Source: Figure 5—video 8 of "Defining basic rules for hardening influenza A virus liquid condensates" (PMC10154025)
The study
The authors change temperature, component concentration or interaction strength in influenza A virus-infected cells and measure the physical behaviour of the cytosolic viral inclusions, which contain viral ribonucleoproteins (vRNPs) and the host protein Rab11a.

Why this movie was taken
It is one channel of a fluorescence loss after photoactivation (FLAPh) experiment. Live human A549 lung cells with endogenous Rab11a levels, expressing GFP (the comparison for GFP-Rab11a cells), were infected with PR8 virus, given photoactivatable paCherry-NP (nucleoprotein, a proxy for vRNPs) and treated with DMSO (vehicle). Imaging was at 12–16 h post-infection. A region of interest was activated with 405 nm light and followed for about 2 min at a stated 1 s/frame. Only GFP (green) is shown here; paCherry-NP and the merge are separate videos. GFP is not fused to a viral protein. The green circle is probably the activated region, but this is not stated. Printed clock 00:00:00 to 00:01:58; scale bar 10 µm.

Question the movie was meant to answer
How is the GFP signal distributed in the cell, and does it change over time inside or outside the circled region?

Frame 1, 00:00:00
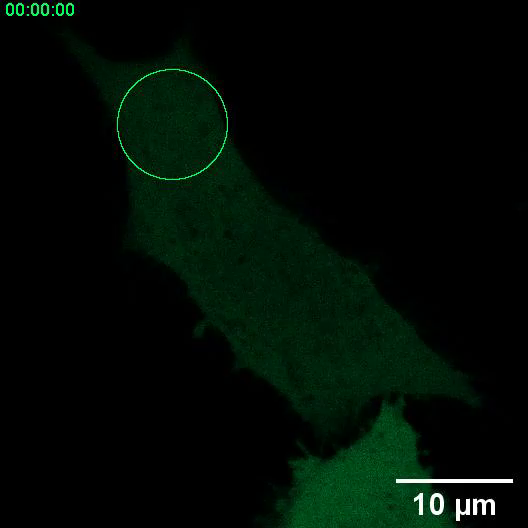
These A549 lung cells are at a stage of influenza infection when, as known from other work, newly made vRNPs leave the nucleus, bind Rab11a on recycling-endosome membranes and gather into liquid-like cytosolic inclusions where genome segments are thought to assemble. The experiment activates paCherry-NP in one region and asks how quickly the marked vRNPs leave it or mix with the rest of the cell. DMSO sets the vehicle baseline, with Rab11a at its natural level. The GFP here is not fused to Rab11a or a viral protein, so it reports the space open to a small soluble protein and cannot show where the inclusions are.

At time zero, the elongated cell holds dim GFP spread through its body and into its tapering ends, with no bright puncta, as expected of a protein that is not recruited to condensates. The mid-body is about 15% dimmer than either end, probably because the nucleus or crowded organelles leave less room for GFP there, though no sharp nuclear outline shows. Small dark spots are probably vesicles or other organelles that exclude GFP. The neighbouring cell is brighter, probably because it expresses more GFP, and sends fine protrusions toward the first cell. GFP inside the circle, near one end of the cell, matches the adjoining cytoplasm, giving an even starting point for later comparison.

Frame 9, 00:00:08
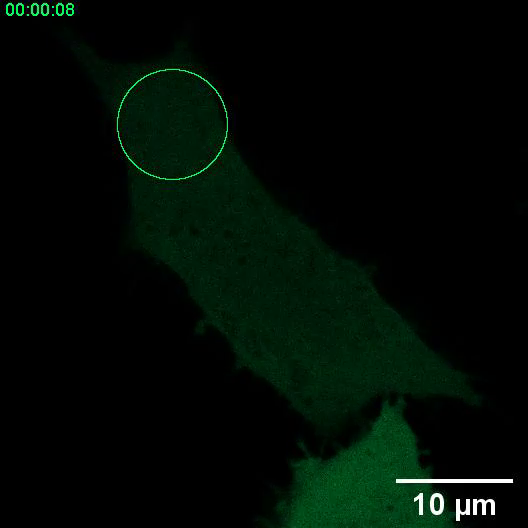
The circled end loses about 18% of its GFP signal between 0:06 and 0:08, after holding steady for the first 6 s. The drop fades with distance: about 12% just beyond the circle, 5% in the mid-body and no more than 2% at the far end, while the neighbour is unchanged. A local pulse of light explains this best. The 405 nm beam that activates paCherry-NP has probably bleached GFP in the circle, and depleted cytosol is already mixing into the adjoining region. The companion paCherry-NP channel of this cell brightens about threefold in the circle at the same moment, which supports the circle being the activated region. GFP can also be switched reversibly into a dark state by light (PMC4169462), so not all of the loss need be permanent.

Three clear GFP-excluding spots just beyond the circle keep nearly the same positions and contrast. This supports their being organelles, probably held by the crowded cytoskeleton. The cell's outline holds, and the neighbour's fine protrusions shift only a little, so cell movement has not caused the GFP loss.

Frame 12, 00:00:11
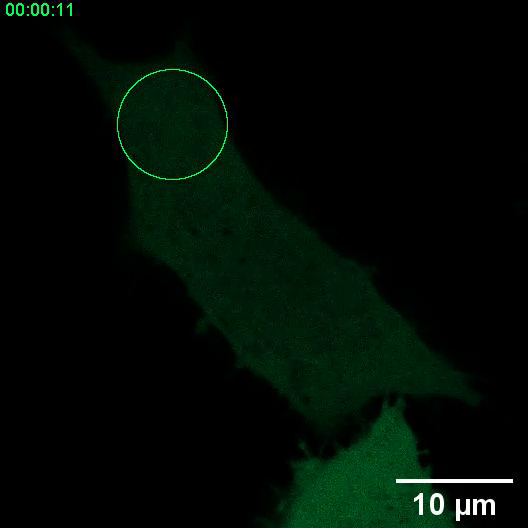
GFP flows back into the circled end within seconds. Its deficit shrinks from about 18% at 0:08 to about 9% at 0:11, and the cytoplasm just beyond it recovers from about 12% to 7% below its starting level. Rapid diffusion of intact GFP from the rest of the cell would do this. From other work, EGFP in human mammary cells diffuses at 14–24 µm² per second (PMC5268495), fast enough to cross a region the size of the circle, about 9 µm, within a few seconds. Recovery of reversibly darkened GFP in place could contribute. The neighbour stays constant, so the change belongs to the illuminated cell and not to the imaging.

The GFP-excluding spots just beyond the circle are far less mobile. The clearest ones can be followed throughout and shift by no more than a few tenths of a micrometre, while a fainter one loses contrast. This fits organelles that are tethered or hindered by the cytoskeleton while small soluble proteins pass around them, though GFP cannot identify them.

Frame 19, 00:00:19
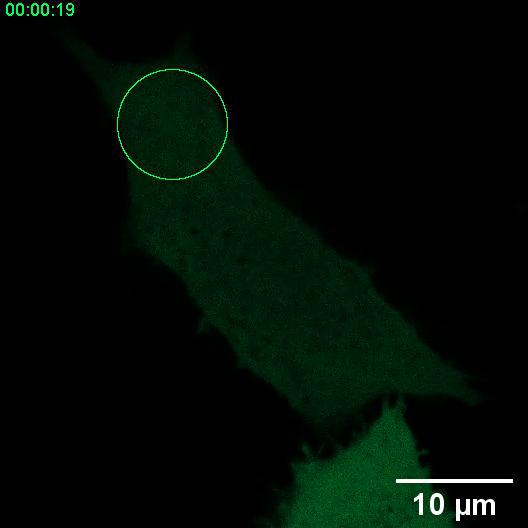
The infected cell finishes evening out its GFP over these 8 s. The circled end climbs from about 91% to 95% of its starting level, while the far end, nearly 30 µm away, settles to about 96–97%. Gain at one end and a delayed loss at the other are what diffusion would produce as bleached and intact molecules mix through the whole cell; reversible darkening alone would not dim the far end. The circle refills with a time constant of roughly 3 s, and the cell is left about 4% dimmer overall, while the neighbour does not dim. No puncta form. Without the paCherry-NP channel, this says nothing about whether vRNPs are leaving the region.

The clearest GFP-excluding spots beyond the circle hold their places, so organelles stay put while the soluble pool mixes around them. The neighbour's fine protrusions, probably actin-based filopodia, shift slightly at their tips while the cell edge behind them stays put. A short curled process on the infected cell's own margin becomes shorter, probably by retraction.

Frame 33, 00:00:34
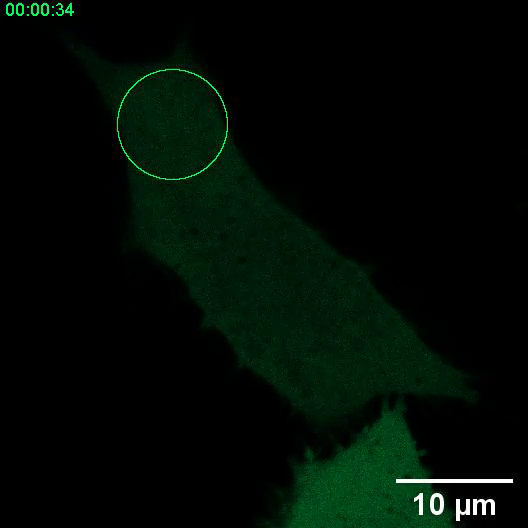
The infected cell's GFP is now back in balance and stays there over these 15 s. The circled end and the far end both sit about 4% below their starting levels, no puncta form, and neither cell dims further. The small loss therefore dates from the light pulse at about 0:08, and ordinary imaging bleaches little. There is also no sign of slow capture of GFP into puncta.

Organelles are less fixed than this pool is steady. One near the cell's lower margin, beside the neighbour, fades within about 5 s, probably as it leaves the thin optical section. Of the three clear spots beyond the circle, two hold their places and one moves about 0.4 µm at about 0:32 without being lost. Small dark spots become clearer in the neighbour from about 29 s, probably as vesicles enter the optical plane.

The neighbour remodels its fine protrusions: a splayed pair at its edge becomes a single thicker tip, probably through actin turnover or tilting, while its cell body stays put. The short curled process on the infected cell's margin is gone by about 0:29.

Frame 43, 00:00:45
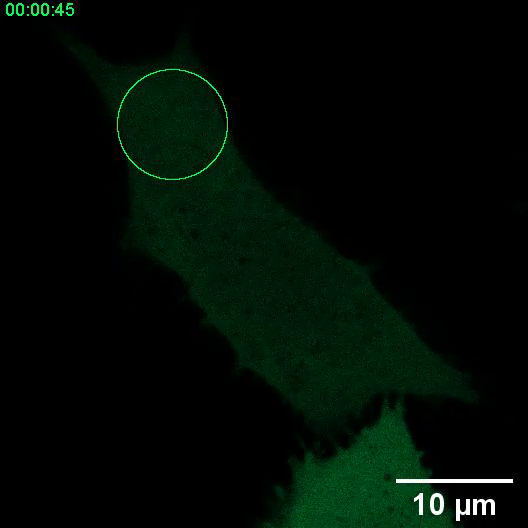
The infected cell keeps its GFP evenly mixed for another 11 s. The circled end still matches the adjoining cytoplasm, no puncta form, and any brightness change stays within frame-to-frame variation, as expected of free GFP that neither bleaches much under imaging nor gathers into puncta.

Organelles move through this steady pool. In the neighbour, a distinct GFP-excluding spot about 0.6 µm wide covers some 1.7 µm between 0:38 and 0:45, including nearly 1 µm within about 2 s. That speed, about half a micrometre per second, would fit a vesicle or endosome carried along the cytoskeleton in bursts. In the infected cell, a spot in the mid-body sharpens, probably as an organelle enters the optical plane, while those beyond the circle stay at their sites. GFP cannot show whether any of them is related to viral inclusions.

The neighbour's thicker protrusion changes shape again, and faint fine processes become visible beside it and along its flank by 0:45, probably filopodia extending or tilting into focus. The cell bodies stay put.

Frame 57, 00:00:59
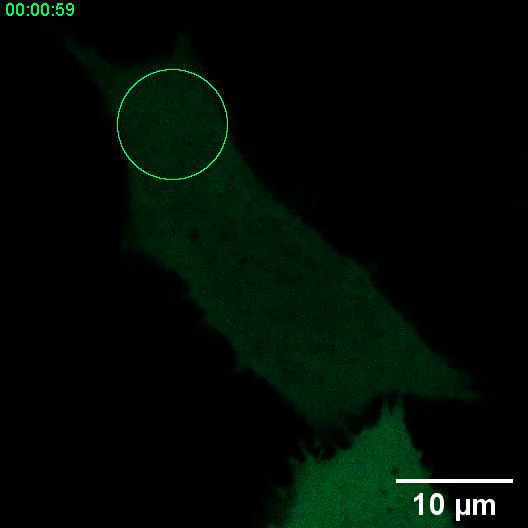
The infected cell still keeps its GFP evenly mixed after 14 more seconds. The circled end matches the adjoining cytoplasm, and neither puncta nor a lasting local loss appears. At about one minute, this inert protein still gives a stable reference for the cytosol.

The neighbour's GFP-excluding organelle moves about 0.8 µm toward the cell's tip by 0:50 and lingers there until about 0:54. It then loses contrast at about 0:56 and is clear again by 0:59 nearly 1 µm away, to one side and slightly back from the tip. Such a stop-and-go path with a reversal would fit a vesicle pulled in turn by opposing motors, though confined drift could look similar. In the infected cell, three GFP-excluding spots beyond the circle remain within a few tenths of a micrometre of their sites, as tethered organelles would.

The neighbour's forked tip persists with slightly altered prongs, and the faint process on its flank becomes less distinct, consistent with filopodial remodelling or tilting. Both cell bodies hold their shape.

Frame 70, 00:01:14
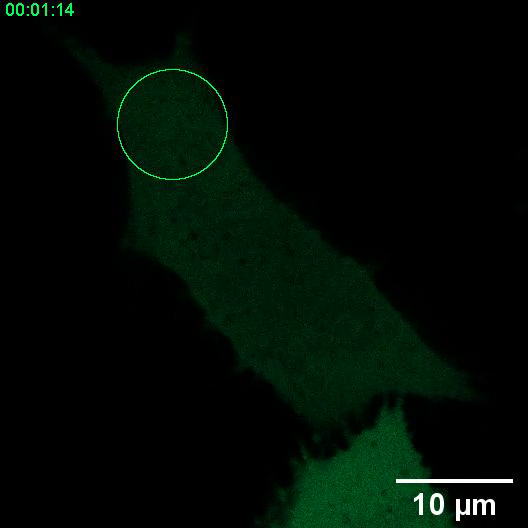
The infected cell keeps free GFP well mixed through another 15 s. The circled end still matches the adjoining cytoplasm, with no puncta or progressive loss, so this inert protein shows no delayed gathering.

The organelles around that pool keep rearranging. The three GFP-excluding spots beyond the circle stay at their sites, one of them with weaker contrast by 1:14. A small spot also becomes visible just inside the circle's edge, probably a vesicle entering the optical plane. In the neighbour, the wandering organelle moves back about 0.9 µm from the tip by 1:05 and then stays near there. A similar spot becomes clear about 3 µm nearer the tip by 1:13, at a site where a spot was also visible at 0:29–0:45. Both are present at once, so this is a second organelle and not the first one transported.

The neighbour's forked tip persists, but its prongs are thinner and dimmer by 1:14, as filopodia might look when thinning or tilting out of focus. A dim rounded body becomes distinct in the gap between the cells by 1:06. Both cell bodies hold their shape.

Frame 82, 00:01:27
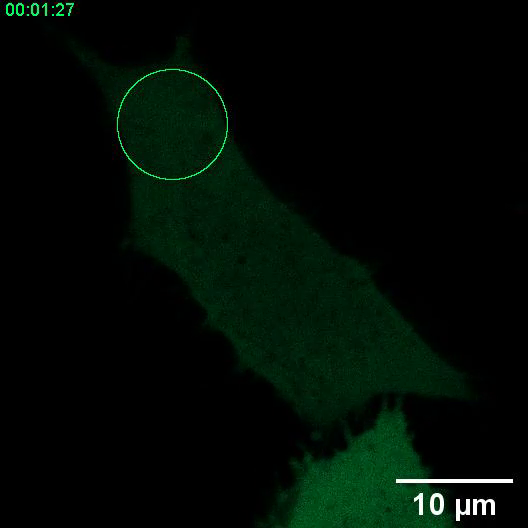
The infected cell keeps free GFP evenly mixed for another 13 s. The circled end still matches the adjoining cytoplasm, with no puncta or progressive loss, so the inert cytosolic reference remains steady nearly a minute and a half in.

The GFP-excluding spots beyond the circle all stay clear enough to follow and keep within about 0.3 µm of their sites, as tethered organelles would. In the neighbour, the spot near the tip lingers within about half a micrometre of its site, losing contrast at about 1:23 and then regaining some. That fits a vesicle bobbing through the optical plane. The organelle that had wandered earlier also rests near its last site.

The neighbour's flank shows a slender process clearly from about 1:21, probably a filopodium extending or tilting into focus, and its forked tip persists. A dim rounded body, under 1 µm across, sits in the gap between the cells throughout. Its low GFP suggests the tip of a process from the infected cell, cut across by the optical section, although a very thin process from the brighter neighbour could look the same.

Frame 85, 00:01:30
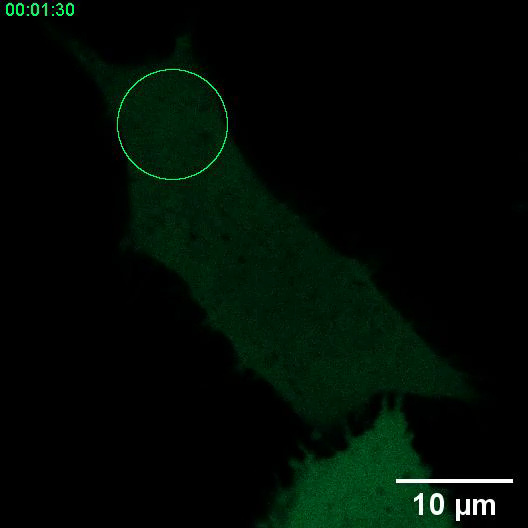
The infected cell's free GFP stays evenly mixed over these 3 s. The circled end still matches the adjoining cytoplasm and no puncta form, so the inert cytosolic reference is unchanged.

The GFP-excluding organelles beyond the circle keep their sites to within about 0.2 µm. Two hold their contrast, while the third weakens briefly and is distinct again by 1:30, as a tethered vesicle might if it bobbed slightly through the optical plane. Two small spots just inside the circle's edge become clearer, and the spot near the neighbour's tip fades. Since some spots sharpen as others fade, organelles moving individually explain this better than a focus shift would. GFP cannot show whether these organelles carry Rab11a.

The neighbour's forked tip, its flank process and the small rounded body between the cells hold their positions, so any filopodial remodelling is too slow to see here.

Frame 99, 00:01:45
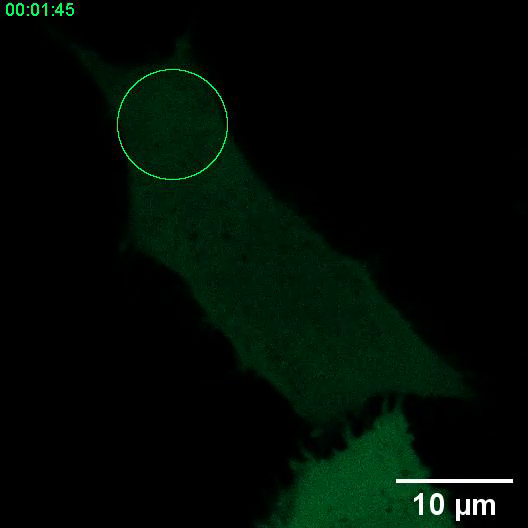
The infected cell keeps free GFP evenly mixed for another 15 s. The circled end still matches the adjoining cytoplasm, and no puncta or progressive loss appear, so this inert protein still shows no sign of being concentrated anywhere.

The GFP-excluding organelles beyond the circle stay put: all three lie within a few tenths of a micrometre of their 1:30 sites. This strengthens the case for tethering or confinement by the cytoskeleton. The spots just inside the circle's edge, by contrast, are much weaker by 1:45, probably because those organelles moved slightly out of the optical plane. In the neighbour, several small spots deeper in the cell body also keep their sites, while the organelle that wandered earlier and then rested for some 40 s begins to shift toward the tip again at about 1:45.

The neighbour's forked tip persists with its prongs leaning slightly, and its flank process broadens, probably through filopodial bending or actin turnover. The small rounded body between the cells becomes less distinct, as a process tip drifting out of focus would. Both cell bodies hold their shape.

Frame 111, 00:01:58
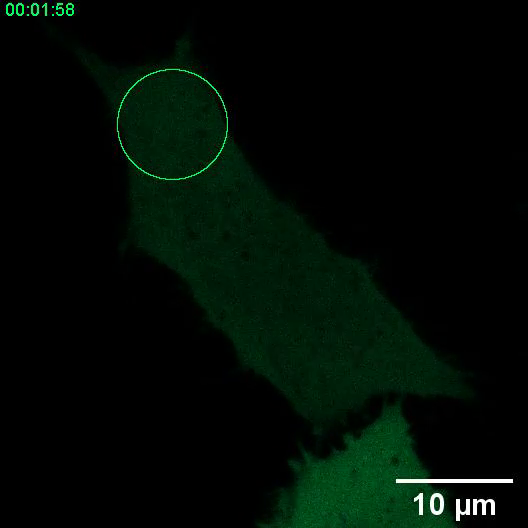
The infected cell finishes the two-minute run with free GFP still evenly mixed. The circled end matches the adjoining cytoplasm, no puncta have formed, and every part of the cell remains about 2–4% below its starting level, where it has stayed since mixing finished at about 0:19. Because GFP exchanges so fast, this steadiness says nothing about vRNP mobility, which needs the paCherry-NP channel.

The neighbour's wandering organelle, about 0.65 µm wide, moves some 1.2 µm toward the tip between 1:45 and about 1:50. It then jitters within about 0.6 µm until the end, a burst and pause that would fit motor transport between tethered periods. In the infected cell, spots just inside the circle's edge regain contrast from about 1:46, while those beyond the circle keep theirs and one drifts about 0.4 µm. Overall sharpness does not change, so organelles moving through the optical plane are more likely than a focus shift.

The neighbour's forked tip thickens at its base while its prongs look shorter by 1:58, and its flank process becomes short and blunt by about 1:52, probably filopodial retraction or tilting.

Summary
In influenza-infected cells, newly made vRNPs are known to gather with Rab11a membranes into liquid-like cytosolic inclusions. This experiment marks vRNPs with paCherry-NP, while free GFP shows the space open to a small soluble protein. GFP was diffuse and without bright puncta throughout. Its main event came between 0:06 and 0:08, when the circled end lost about 18% of its signal, with progressively smaller losses farther away and none in the neighbour. The circle refilled with a time constant of about 3 s, while the far end dimmed a few seconds later, and by about 0:19 the whole cell had levelled off about 4% below its start. This fits GFP bleached by the activating light and then mixed through the cell by rapid diffusion.

Small GFP-excluding spots, probably vesicles or other organelles, behaved differently. Three beyond the circle could be followed for the whole run and stayed within about 0.6 µm of their sites, as tethered organelles would. Others came and went, probably by crossing the optical plane. One organelle in the neighbour moved in bursts back and forth over about 2 µm. The neighbour also remodelled its fine protrusions while its body stayed put.

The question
GFP is spread through the cytoplasm and tapering ends of the elongated cell, about 15% dimmer through the mid-body, apart from small dark spots; the neighbour is brighter throughout. It does change over time: it falls inside the circle at 0:08, recovers to about 91% by 0:11 and 95–96% by 0:19, and is then steady to 1:58. Outside, the adjoining cytoplasm dips and recovers less steeply, and the far end falls by 3–4% without first dipping. The circle is very probably the activated region, because paCherry-NP in the companion channel brightens there about threefold at 0:08. That paCherry-NP signal then declines over the remaining two minutes, far more slowly than GFP re-equilibrates. The movie therefore answers its question well, and serves the wider experiment as a reference for free diffusion. It cannot by itself report vRNP mobility or inclusion positions.

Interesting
1. The activating pulse gives an unplanned measure of GFP mobility (0:06–0:19). Diffusion is well supported, because the far end loses signal as the circle gains it, and EGFP is known to diffuse at 14–24 µm² per second in mammary cells (PMC5268495). Part of the rebound could be GFP returning from a reversible dark state (PMC4169462). Repeating the pulse in fixed cells would separate the two.

2. The three lasting GFP-excluding spots beyond the circle (0:00, 0:19, 0:59, 1:58) also hold less paCherry-NP than their surroundings, and GFP at the brightest paCherry-NP puncta differs by only about 1% from elsewhere. The spots are therefore probably membrane-bound organelles and not vRNP inclusions, and the inclusions neither trap nor visibly exclude GFP at this resolution. I am fairly sure of this for these spots, but not of their identity. Staining Rab11a and lysosomes would test it.

3. The neighbour's wandering organelle (0:38–0:59, 1:45–1:58) reverses direction and pauses for up to about 40 s, which suggests motors alternating with tethering. It is briefly out of focus and partly hidden by the scale bar, so its path is not perfectly continuous. Fast z-stacks with and without nocodazole would test microtubule transport.

4. No sharp nucleus stands out, but the mid-body is dimmer in GFP. It may hold the nucleus, or crowded organelles; confidence is low. Hoechst staining with a z-stack would decide.

